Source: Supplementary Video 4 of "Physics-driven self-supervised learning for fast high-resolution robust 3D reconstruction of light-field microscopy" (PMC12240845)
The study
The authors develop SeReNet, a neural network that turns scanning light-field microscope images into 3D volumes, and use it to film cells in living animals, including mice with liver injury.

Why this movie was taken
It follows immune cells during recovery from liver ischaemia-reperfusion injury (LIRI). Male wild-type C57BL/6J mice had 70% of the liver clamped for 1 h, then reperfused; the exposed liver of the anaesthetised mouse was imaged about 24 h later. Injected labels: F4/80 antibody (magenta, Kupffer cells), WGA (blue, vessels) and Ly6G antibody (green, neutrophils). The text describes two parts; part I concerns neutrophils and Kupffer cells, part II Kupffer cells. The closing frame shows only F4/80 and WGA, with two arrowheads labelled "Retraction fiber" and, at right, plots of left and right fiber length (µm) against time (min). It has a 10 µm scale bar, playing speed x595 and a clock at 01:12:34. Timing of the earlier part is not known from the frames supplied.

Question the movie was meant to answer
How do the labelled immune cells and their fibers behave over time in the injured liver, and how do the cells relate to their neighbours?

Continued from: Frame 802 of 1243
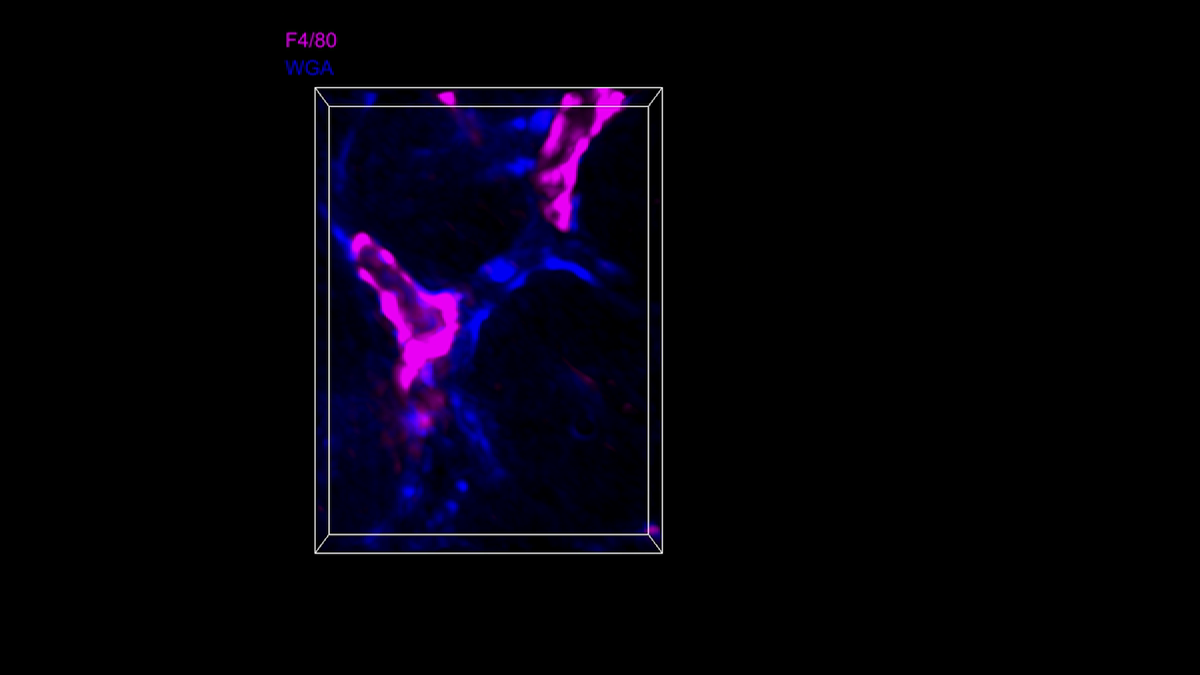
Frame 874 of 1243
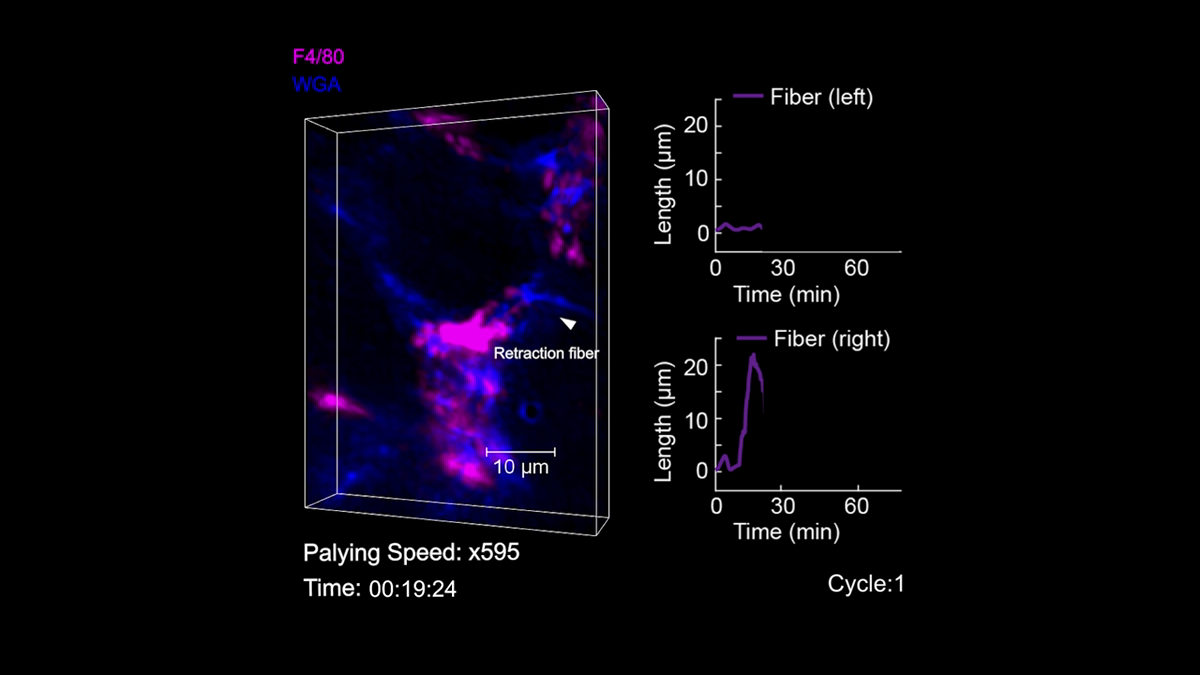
The forked Kupffer cell shifts its mass within the sinusoid junction, then sends a process toward its neighbour and partly withdraws it. Between 00:01:49 and 00:06:11 it vacates one branch and fills another, leaving bare WGA-lined wall and little fiber (left trace 1–2 µm). Its faint lower F4/80 may therefore have been a leading process, and the cell is not firmly anchored.

From 00:10:36 to 00:14:59 the F4/80 process grows from about 7 to 22 µm, nearly 3.5 µm/min, along the other branch and almost to the neighbour's tip. The cell body does not retreat to match, so the labelled retraction fiber looks more like an actin-driven protrusion, though an unseen neutrophil could pull it. Its route shows the WGA-bright body did not block the vessel.

By 00:19:24 the plot has fallen to roughly 15–17 µm; F4/80 gathers at the junction, with patchy remnants ahead. Recoil or actomyosin contraction would fit, but the neighbour turns patchy and dims in the same view as the tissue begins to shift, so motion or drift in depth may exaggerate the loss. Lasting contact is not shown.

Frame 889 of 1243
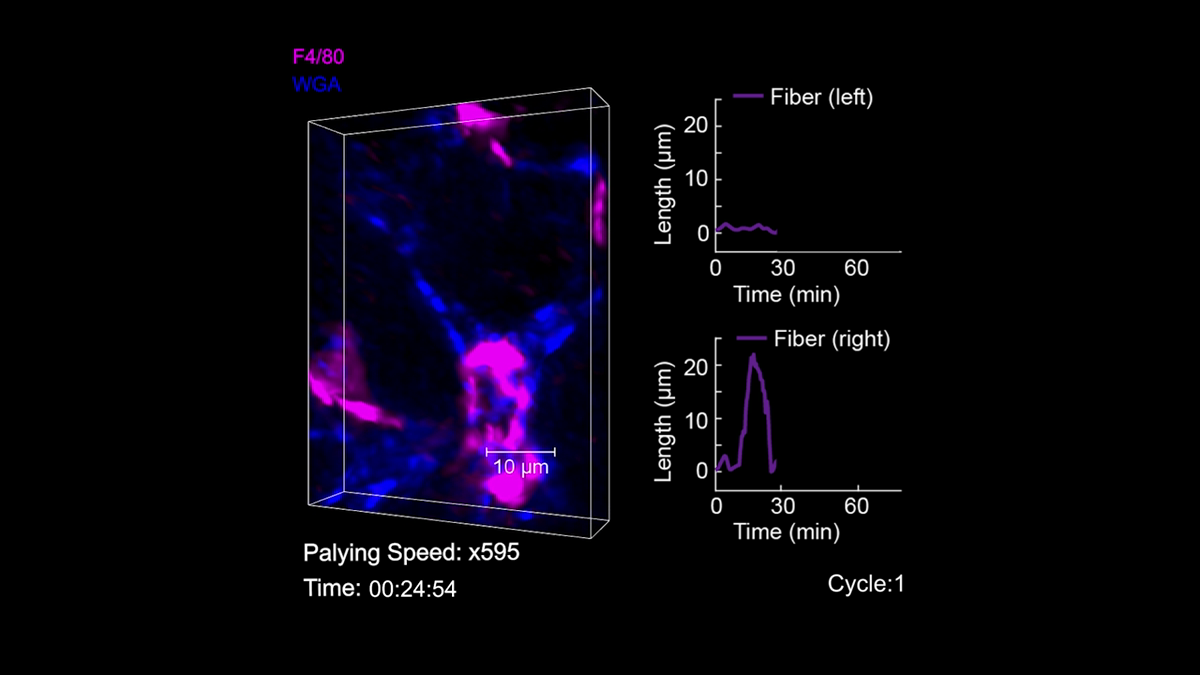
The forked Kupffer cell finishes taking back its process and rounds up at the sinusoid junction. The F4/80 process is still a short, pointed extension at 00:20:29 and 00:21:37, then is gone by 00:22:42, leaving a smooth dome. The right trace falls from 22 µm to near zero at roughly 3 µm/min, about as fast as it grew; its last 2 µm upturn is within earlier fluctuation. Actomyosin contraction with loss of tip adhesion would probably do this. Because the body stays put and reabsorbs the extension, this looks more like a probing protrusion than a classical retraction fiber. The empty WGA-lined branch holds no obvious F4/80 fragment.

F4/80 brightens in several cells at once, so the patchiness at 00:19:24 was probably partly depth drift, and the "remnants" I described need not be shed membrane. The vessels also shift sideways, so the neighbour's move to the edge is not evidence of crawling.

Below the dome, F4/80 lines both sinusoid sides down to a compact mass: one spread cell, or two touching.

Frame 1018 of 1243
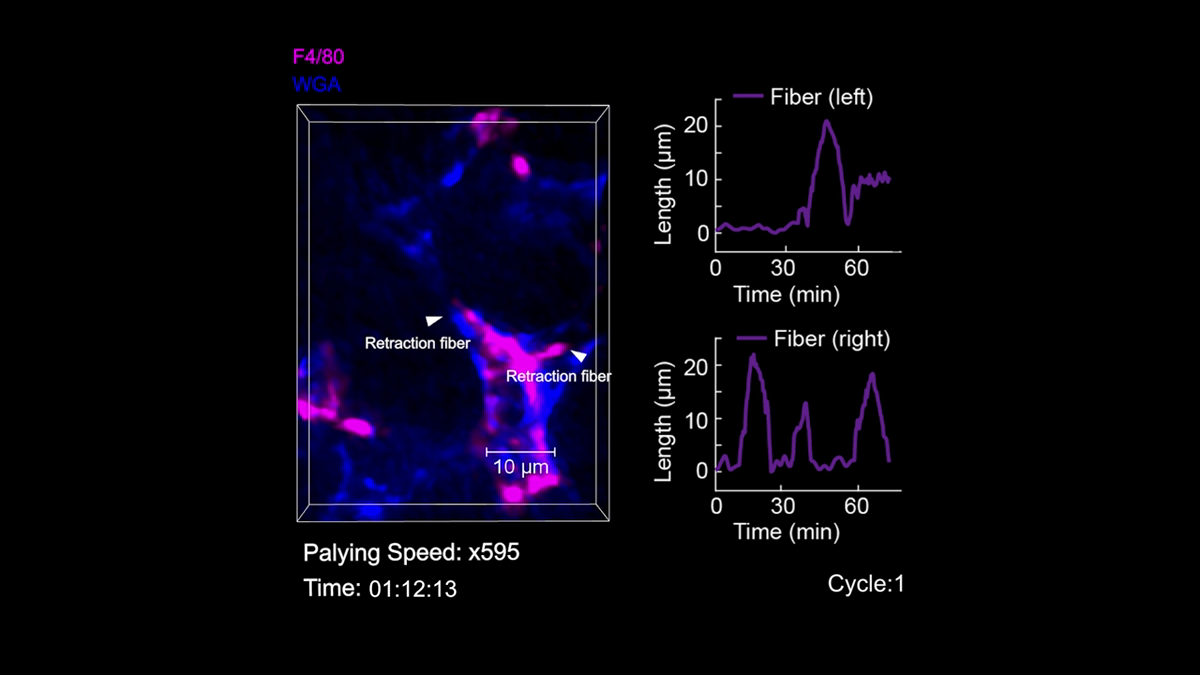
The Kupffer cell stays at the sinusoid junction while extending and withdrawing processes repeatedly into two branches, which fits local probing better than migration. The right process regrows to about 13 µm, then collapses near 40 min just as the left one sets out, reaching about 21 µm at roughly 2.5 µm/min and retracting almost to nothing by 56 min. That handover suggests competition for membrane or actin machinery, but at 01:04:30 both are out together, the right near a third peak of about 18 µm, so the trade-off is not strict. The regrown left process holds near 10 µm, probably stabilised by adhesion to the WGA-lined wall, while the right shortens again to a stub.

Because the body does not retreat as they lengthen, repeated actin-driven protrusion and contractile withdrawal remain my preferred reading, despite the "retraction fiber" labels; passing unlabelled cells could also pull. My earlier "not firmly anchored" was too strong. In uninjured mouse liver, other workers saw Kupffer cells move protrusions actively around a static cell body and catch particles with them (PMC9525399). Sampling blood is thus a plausible function here, but neither capture nor signalling is shown. The F4/80-lined sinusoid walls below persist but grow patchy, perhaps through cell thinning or depth drift.

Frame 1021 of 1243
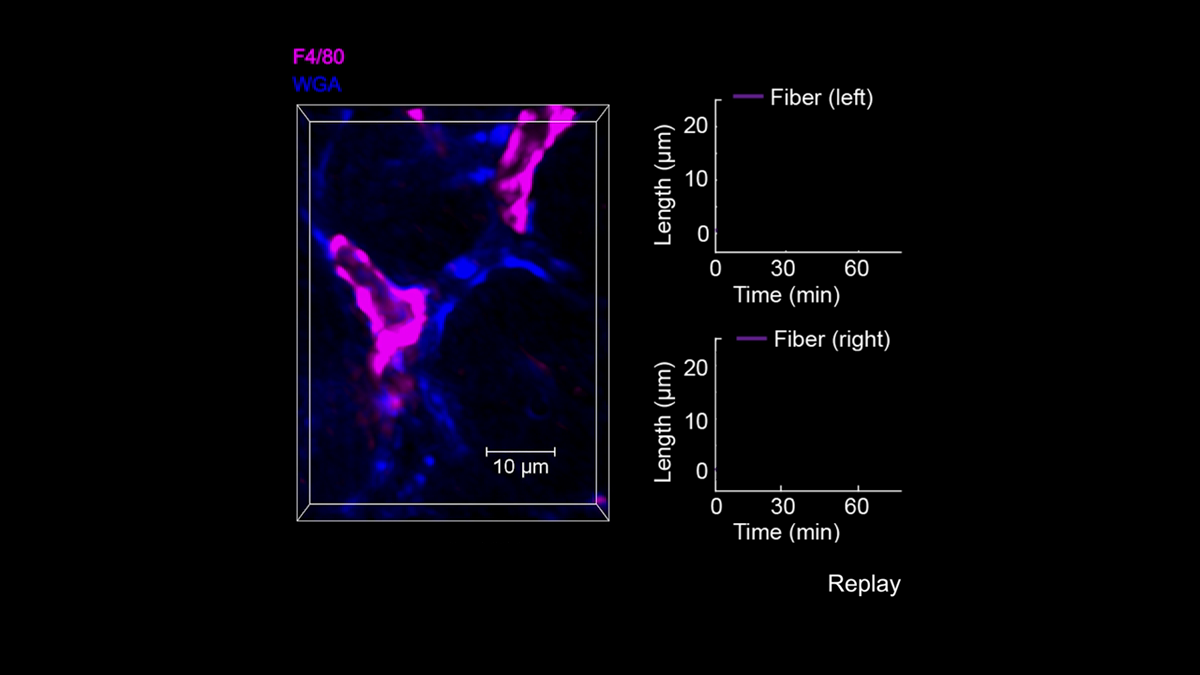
The Kupffer cell has not snapped back: the recording restarts for a replay, with both length traces emptied, so this is the opening state again.

Setting the opening beside the end shows the cell redistributing itself. It begins with a broad, hollow-looking F4/80 arm about 15 µm long filling the left sinusoid branch, and ends with only a thin process there, a short right stub and F4/80 lining the walls below the junction. The left fiber is plotted near 1 µm at the start, so that trace excludes the broad arm, and the later left process probably re-enters a branch the cell had already occupied. The arm's early withdrawal left no long tether, which again favours renewed protrusion over a classical retraction fiber.

My contrast between local probing and migration was too sharp: slow downward crawling could accompany probing, unless the lower F4/80 belongs to another cell. The elongated neighbour's absence at the end fits tissue drift rather than migration.

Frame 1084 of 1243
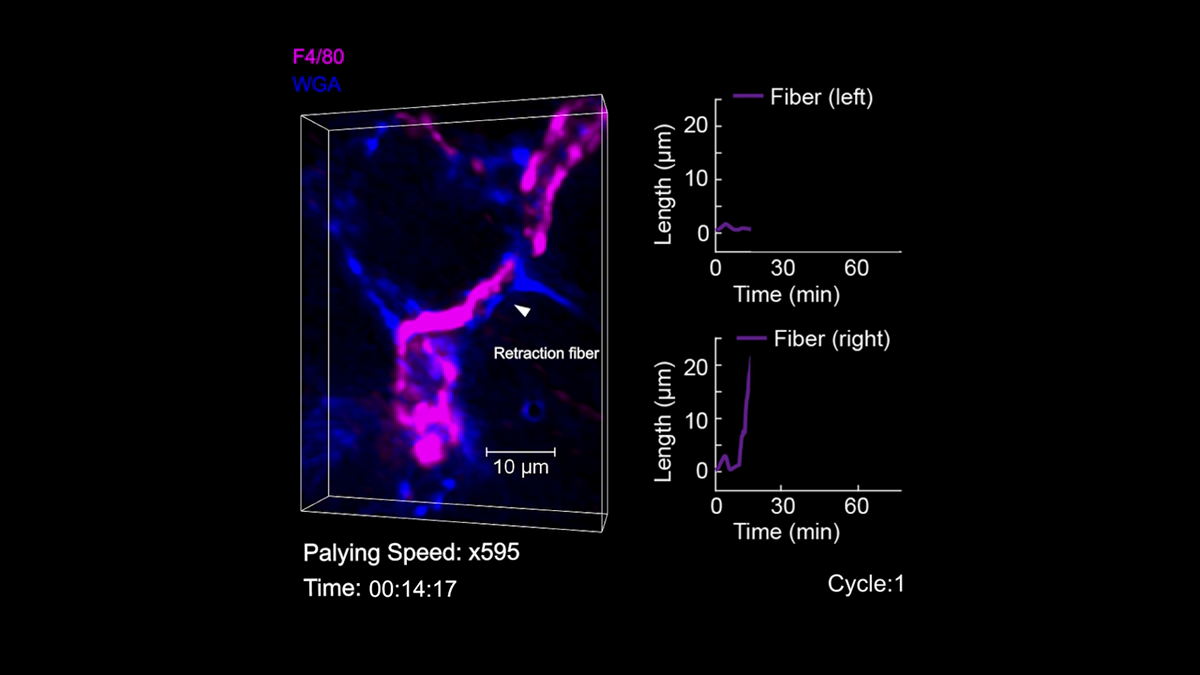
The replay shows the Kupffer cell relocating first and protruding afterwards. At 00:03:17 the F4/80-labelled cell spans the left branch and the vessel below the junction as one patchy but continuous column. By 00:06:35 the left branch is bare, and the lower vessel is filled. This favours one redistributing cell, rather than a second cell below, and corrects my "slow downward crawling": the main move was early and took only minutes.

The cell then seems to reverse polarity. Its lower tip draws up a few micrometres by 00:09:52, and F4/80 strengthens along its upper edge, the former rear, where the right process emerges. That process lengthens to about 21 µm by 00:14:17, averaging about 4.5 µm/min, while the lower mass stays put and the upper walls thin. Membrane redistribution and actin growth would probably do this, better than tethering behind a retreating body. The tip still stops about 3 µm short of the neighbour, so contact is not shown.

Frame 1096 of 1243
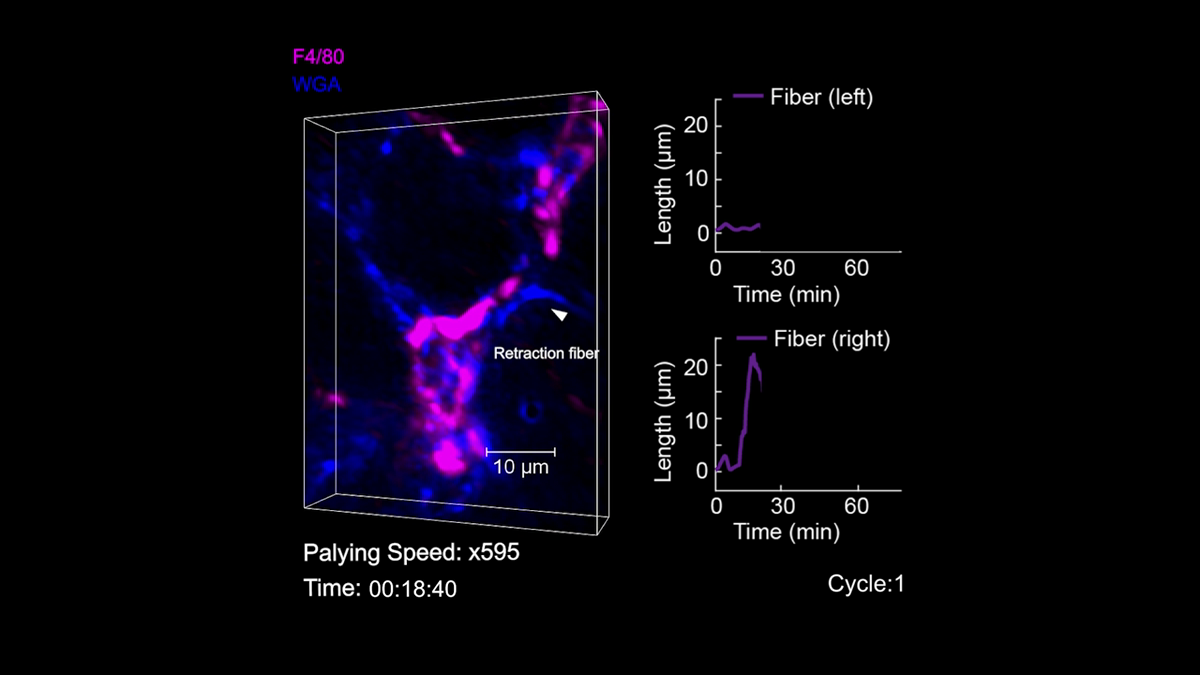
The Kupffer cell's process comes closest to its neighbour, then withdraws from the tip while its base stays put. At 00:15:22–00:16:27 the F4/80-labelled tips are only about 1–2 µm apart in this projection. Contact remains unproven, since the tips could differ in depth or touch through finer membrane. The plotted length then drops from about 22 to 17 µm by 00:18:40, at roughly 2 µm/min.

The process thins unevenly: its far end disappears, while a F4/80-bright bead holds nearly the same place as the link behind it fades. F4/80 stays strong at the base, which bends and thickens. Lost tip adhesion and returning membrane would probably do this, with the bead marking a remaining attachment or membrane swelling; an actual break is not shown. The loss is sequential, starts at the tip and begins while the vessels move less than 1 µm between views, so tissue drift alone does not explain it, although the neighbour also grows patchy.

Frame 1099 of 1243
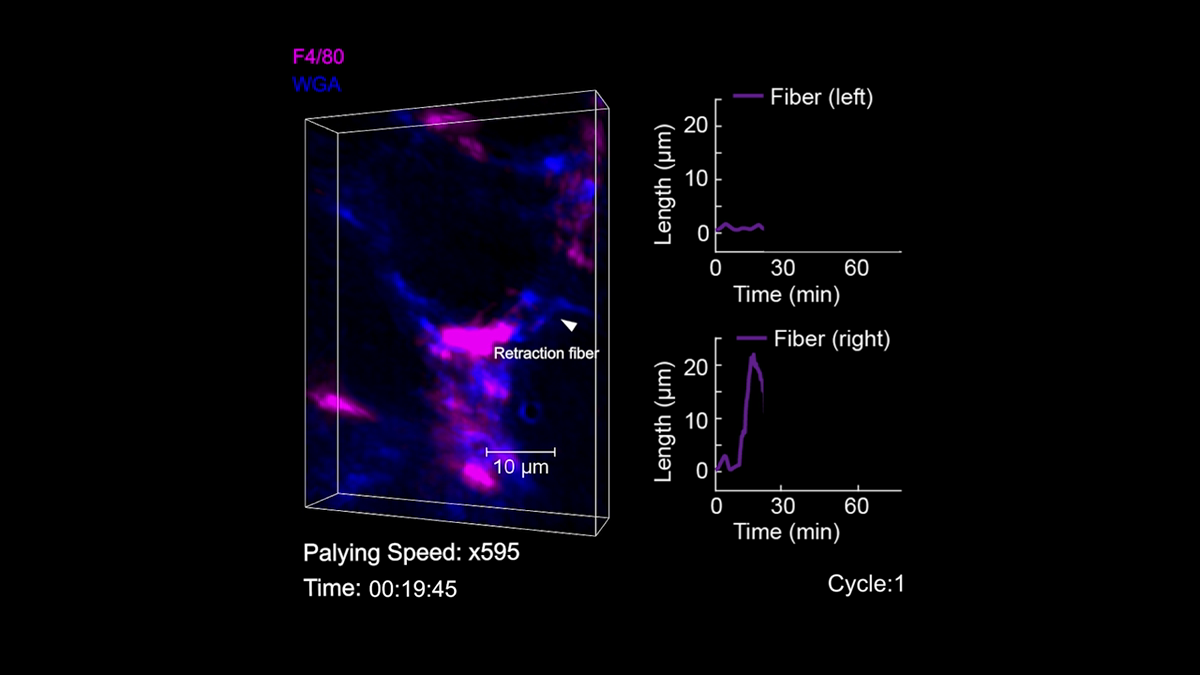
The Kupffer cell appears to gather its right process into its base, but the tissue moves at the same moment, so this step is hard to judge. Between 00:18:40 and 00:19:45 the F4/80 bead and its link disappear, while the two lobes at the junction merge into one thick bar about 10 µm wide. The plotted length falls only from about 17 to 15 µm, about as fast as before. Actomyosin contraction and membrane return would probably produce this.

Faint F4/80 threads lie ahead of the bar, one running toward a WGA-bright spot on the branch. Thin membrane left attached after the bulk withdraws is what a retraction fiber should look like, but the neighbouring Kupffer cell breaks into similar streaks in the same view, so the threads are more likely blur from motion or depth.

Cells and vessels shift together by roughly 4 µm, the neighbour dims and a separate F4/80-positive cell brightens. Drift in depth therefore probably accompanies the withdrawal; the bead may have been absorbed or simply left focus.

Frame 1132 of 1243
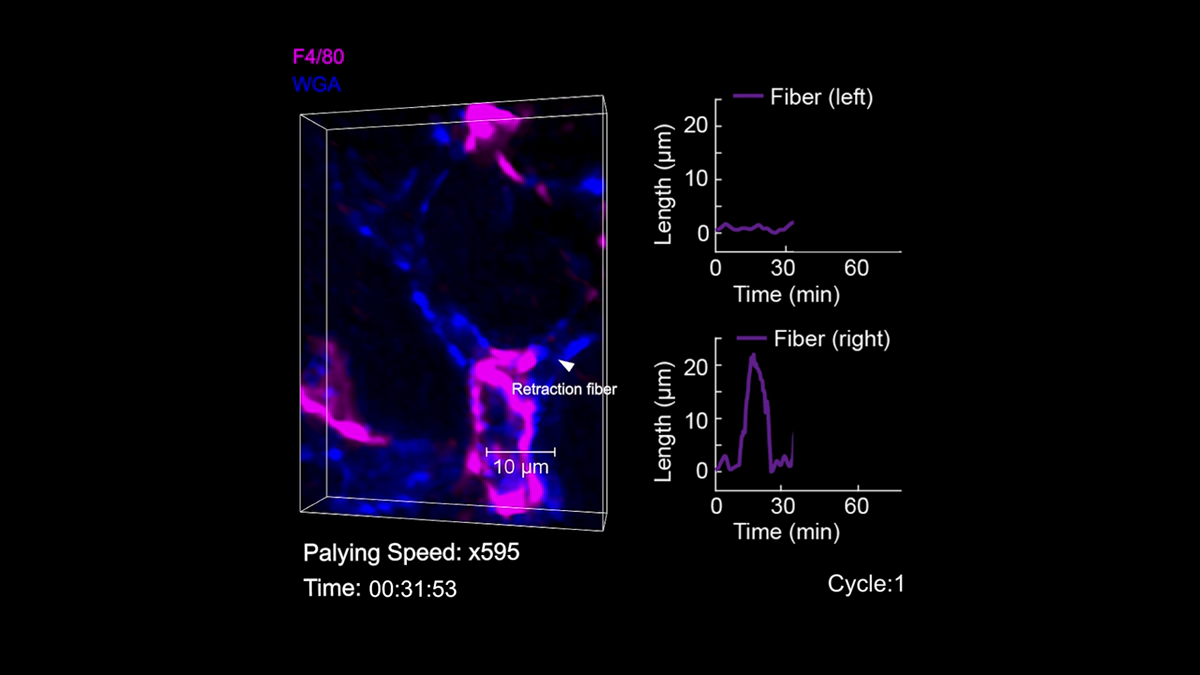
The Kupffer cell finishes withdrawing its right process, pauses for several minutes as a rounded dome, then starts a new protrusion from the same shoulder. A short F4/80-labelled point remains at 00:21:57 and is gone by 00:24:10. Plotted length stays below about 3 µm until it jumps to roughly 7 µm at 00:31:53, when a stubby lobe appears toward the right branch. The dome thins into an arch as the lobe emerges, so stored membrane probably feeds it, driven by actin growth, while the body does not pull back.

The cell outlines sharpen after 00:19:45, yet neither the bead nor the threads reappear in the WGA-lined branch. This makes real withdrawal of the process likelier than focus loss alone, and supports reading the threads as blur rather than lasting retraction fibers.

Below, F4/80 keeps lining both sides of the vessel down to the basal mass, as a single cell spread around the lumen would. The adjacent Kupffer cell changes little from 00:21:57, suggesting that this activity is local to the junction cell.

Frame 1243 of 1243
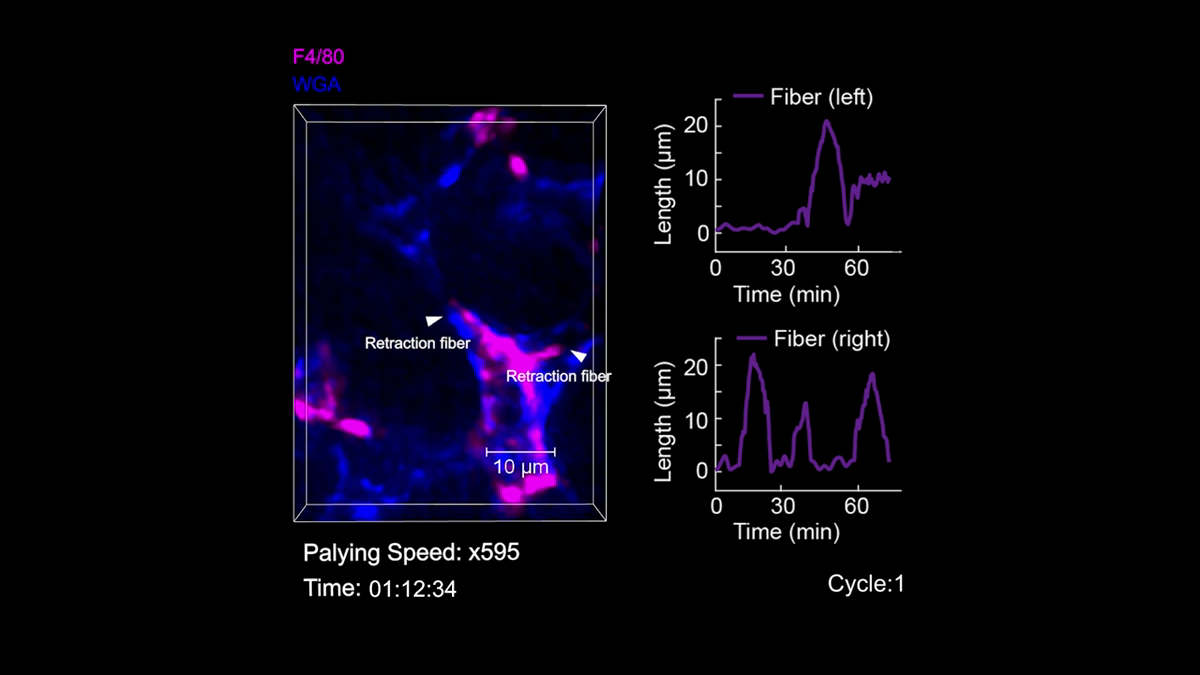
The Kupffer cell keeps exploring both sinusoid branches from a fixed junction, and the replay shows membrane moving between its body and processes. By 00:38:28 the stubby lobe has become a tapered right process about 13 µm long, which then collapses. The left process is about 20 µm long at 00:45:03, but faint and streaked; by 00:51:41 it is shorter and brighter, as if thin membrane advances first and then thickens as it draws back. It nearly vanishes in the plot around 55 min before regrowing to 10 µm.

At 01:05:59 both processes are out and the body has thinned to a Y, then the right one shortens to a stub. A shared membrane supply would explain this without strict alternation. Actin-driven extension with contractile withdrawal still fits best, with the left process probably held by adhesion.

F4/80 fades along one sinusoid wall. The adjacent Kupffer cell also loses its pointed tip and veil, so I was too quick to call the activity local; depth drift may contribute. Contact and signalling remain unshown.

